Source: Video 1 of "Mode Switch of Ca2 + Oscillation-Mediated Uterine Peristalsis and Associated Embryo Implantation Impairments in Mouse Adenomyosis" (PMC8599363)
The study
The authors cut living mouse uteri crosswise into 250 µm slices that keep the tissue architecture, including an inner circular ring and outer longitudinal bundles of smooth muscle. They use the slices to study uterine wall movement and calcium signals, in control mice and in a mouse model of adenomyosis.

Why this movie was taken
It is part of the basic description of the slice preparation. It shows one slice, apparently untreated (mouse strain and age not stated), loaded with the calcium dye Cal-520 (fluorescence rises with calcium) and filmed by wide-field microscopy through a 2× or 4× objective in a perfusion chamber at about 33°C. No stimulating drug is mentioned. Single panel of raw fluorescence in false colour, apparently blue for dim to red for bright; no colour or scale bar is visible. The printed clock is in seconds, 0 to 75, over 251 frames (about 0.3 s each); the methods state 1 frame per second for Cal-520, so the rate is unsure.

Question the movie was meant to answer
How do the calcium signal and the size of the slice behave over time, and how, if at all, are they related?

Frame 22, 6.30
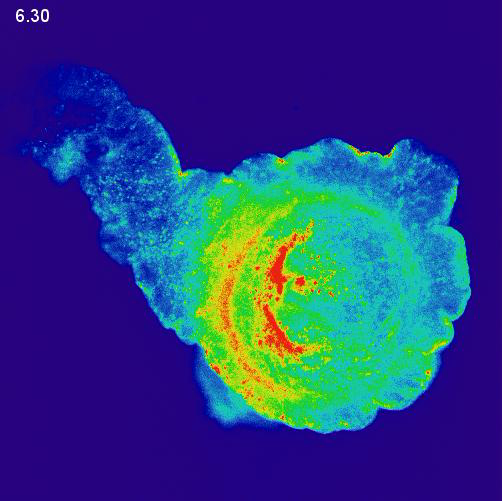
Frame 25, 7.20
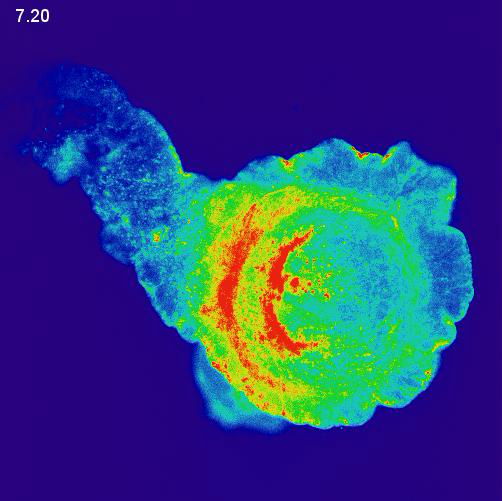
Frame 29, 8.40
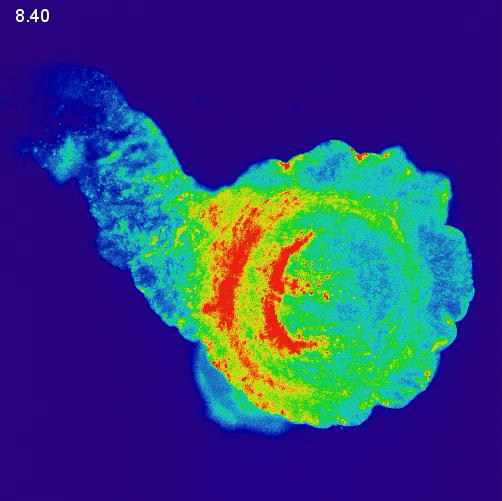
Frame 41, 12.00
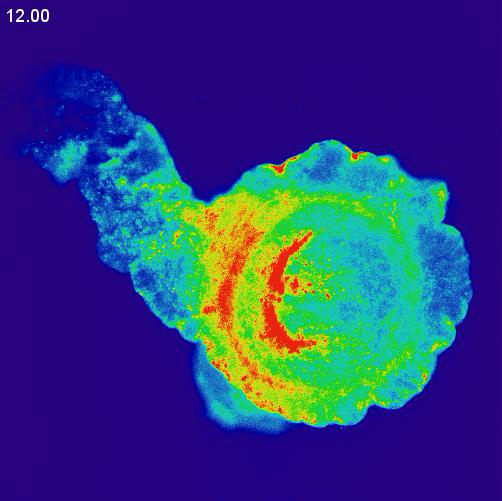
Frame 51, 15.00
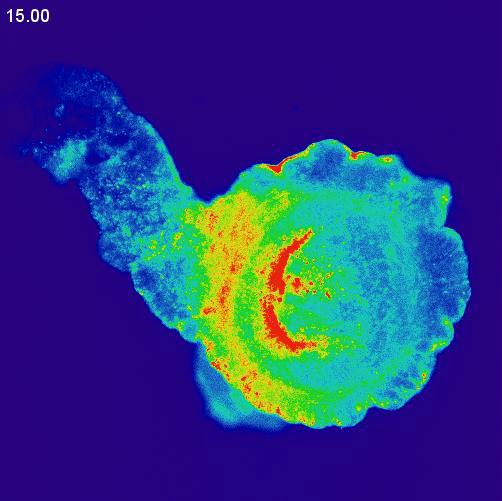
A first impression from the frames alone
Start site of the bursts moves, and is separate from the strongest responder. Seen: bursts 1 and 2 appear first on the mesometrial side (clock 5.7 and 12.3). Bursts 3 and 4 appear first as a thin band in the upper ring (15.6-15.9 and 21.0), while the arc is still fading. Yet the mesometrial arc ends with the strongest and longest signal every time. Inference: initiation and response strength are separate properties. After the first two bursts the arc may be more refractory, letting the upper ring reach threshold first. A source outside the slice plane could mimic the shift.

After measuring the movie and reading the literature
Uterine calcium waves start at changing sites
In a thin ring cut from a mouse uterus, the place where a calcium wave first appeared changed between some of the successive peaks of one burst, and it did so again in one burst of a second slice from the same paper.

The tests that would explain this finding cannot be run here: there is no voltage recording, gap-junction block or serial slice. The one available test of the reader's cause, earlier recovery, failed in 4 of 4 peak pairs. What remains is a statement about timing.

The movie shows one spontaneous burst of calcium peaks in the ring of circular muscle. The reader said the peaks start in different places and that the start is not where the response is strongest. The first part holds in narrowed form; the second does not hold in this movie.

An angle-time map shows the first peak starting at the left/lower-left, with the top 0.3-0.4 s later. In the third and fourth peaks the top leads and the left arc follows by about 0.4 and 0.6 s. These leads are one, one and two frames, with rises many times the noise. The order survives three thresholds, removal of the decaying baseline and inspection of raw colours. The reader's second peak is wrong: the upper ring and left side brighten in the same frame after a partial dip. So the start moved at one of two transitions between clear peaks.

Video 6, another slice, gives two of two: its peaks begin at the upper left, lower right and top, and the front can be followed round the ring over 1-2 s. Its first and third sites are near each other, so recurring sites are as likely as wandering ones. It may be adenomyotic tissue, and I did not open Fig 7, which its caption names. The other four movies could not test origin.

Strength depends on the measure. The mesometrial arc is brightest in raw signal, but also brightest at rest and partly clipped. Relative to rest, the upper ring responds most, and start sites are among the strongest in three of three peaks. The paper's own normalised snapshot shows the left/lower-left hottest, so the ranking is unsettled. Video 6 is mixed: its start sites are rarely the strongest, yet in its second peak earlier regions are also stronger.

The best explanation is several possible initiation sites in coupled muscle, with the leader changing. That is inference; a source outside the image plane is not excluded.

The paper averages calcium over the ring, and the passages and figures I opened do not report start sites. A review already describes multiple, mobile initiation sites in myometrium, and sphincter slices show several fixed ones. This is a new example of known behaviour: a change of leader between peaks of one burst, seen at three of four transitions in two slices.

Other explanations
1. Refractory arc / earliest recovery choosing the site (about 30%; compatible with the main explanation). The test came out against proof: 0 of 4 peak pairs pass a circular-shift null (p = 0.14 and 0.16 in Video 1; 0.29 and 0.11 in Video 6, 30% threshold), although all four have the expected sign (rho 0.73, 0.70, 0.56, 0.68). With previous plateau duration instead, rho falls to 0.14-0.73, none significant at that threshold; one of 12 duration tests reached p = 0.04 (Video 1, 15% threshold), not corrected. In Video 6 the first region off after peak 1 (about 75 deg) is not the next origin (327 deg).
2. A few fixed sites competing for the lead (about 40%, a form of the main explanation): fits the recurrence of the top and upper-left sites; too few peaks to test.
3. Source outside the imaged plane, breaking through at different points (about 20%). FOR: 250 um slice, wide-field view. AGAINST: in Video 6 the start is local and grows continuously. Not excluded; needs serial or confocal imaging.
4. Residual decay in the arc hiding an early rise (about 5%): extrapolating the pre-peak trend still leaves the arc 1-2 frames late.
5. Movement or focus (about 3%): the new band lies inside the muscle ring and far above noise.
6. Camera timing or spliced frames (about 1%): frame differences are continuous, and fronts move in different directions.

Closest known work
NEAREST: PMC13134432 (myometrial pacemaking review; passages opened): action potentials start at multiple sites in many species, calcium imaging looks similarly variable, and mobile initiation sites with no fixed pacemaker are proposed for human myometrium. Same: changing start site. Left as new: the change seen round a mouse circular-muscle ring, between peaks of one burst.
PMC10844222 (mouse anal sphincter slices; passages opened): several fixed pacemaker points start calcium waves. Same: slice ring, several origins. Differs: other organ, fixed and mostly unsynchronised sites, waves seldom span the slice.
Not opened, openings only: PMC6046083 (rat placental pacemaker zones), PMC9164003 (human labour imaging; the review says activation patterns differ between contractions), PMC10973447 (non-pregnant rat mapping), PMC4503816 (human myometrial slices).

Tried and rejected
Mesometrial start of "burst 2": rejected, top and left rise together. "Every peak starts somewhere new": rejected, peaks 3 and 4 share the top. Mesometrial arc as strongest responder: not supported after normalising in Video 1; in Video 6 the strongest arc is right/lower-right in raw signal and bottom (273-279 deg) normalised, away from the bright attachment at lower left. Start separate from strength in Video 1: not supported after normalising. Last-off to last-on correlation as proof of refractoriness: nominal p values do not survive a circular-shift null. Start-site analysis of Video 2: dominated by contraction. A check was an empty test.

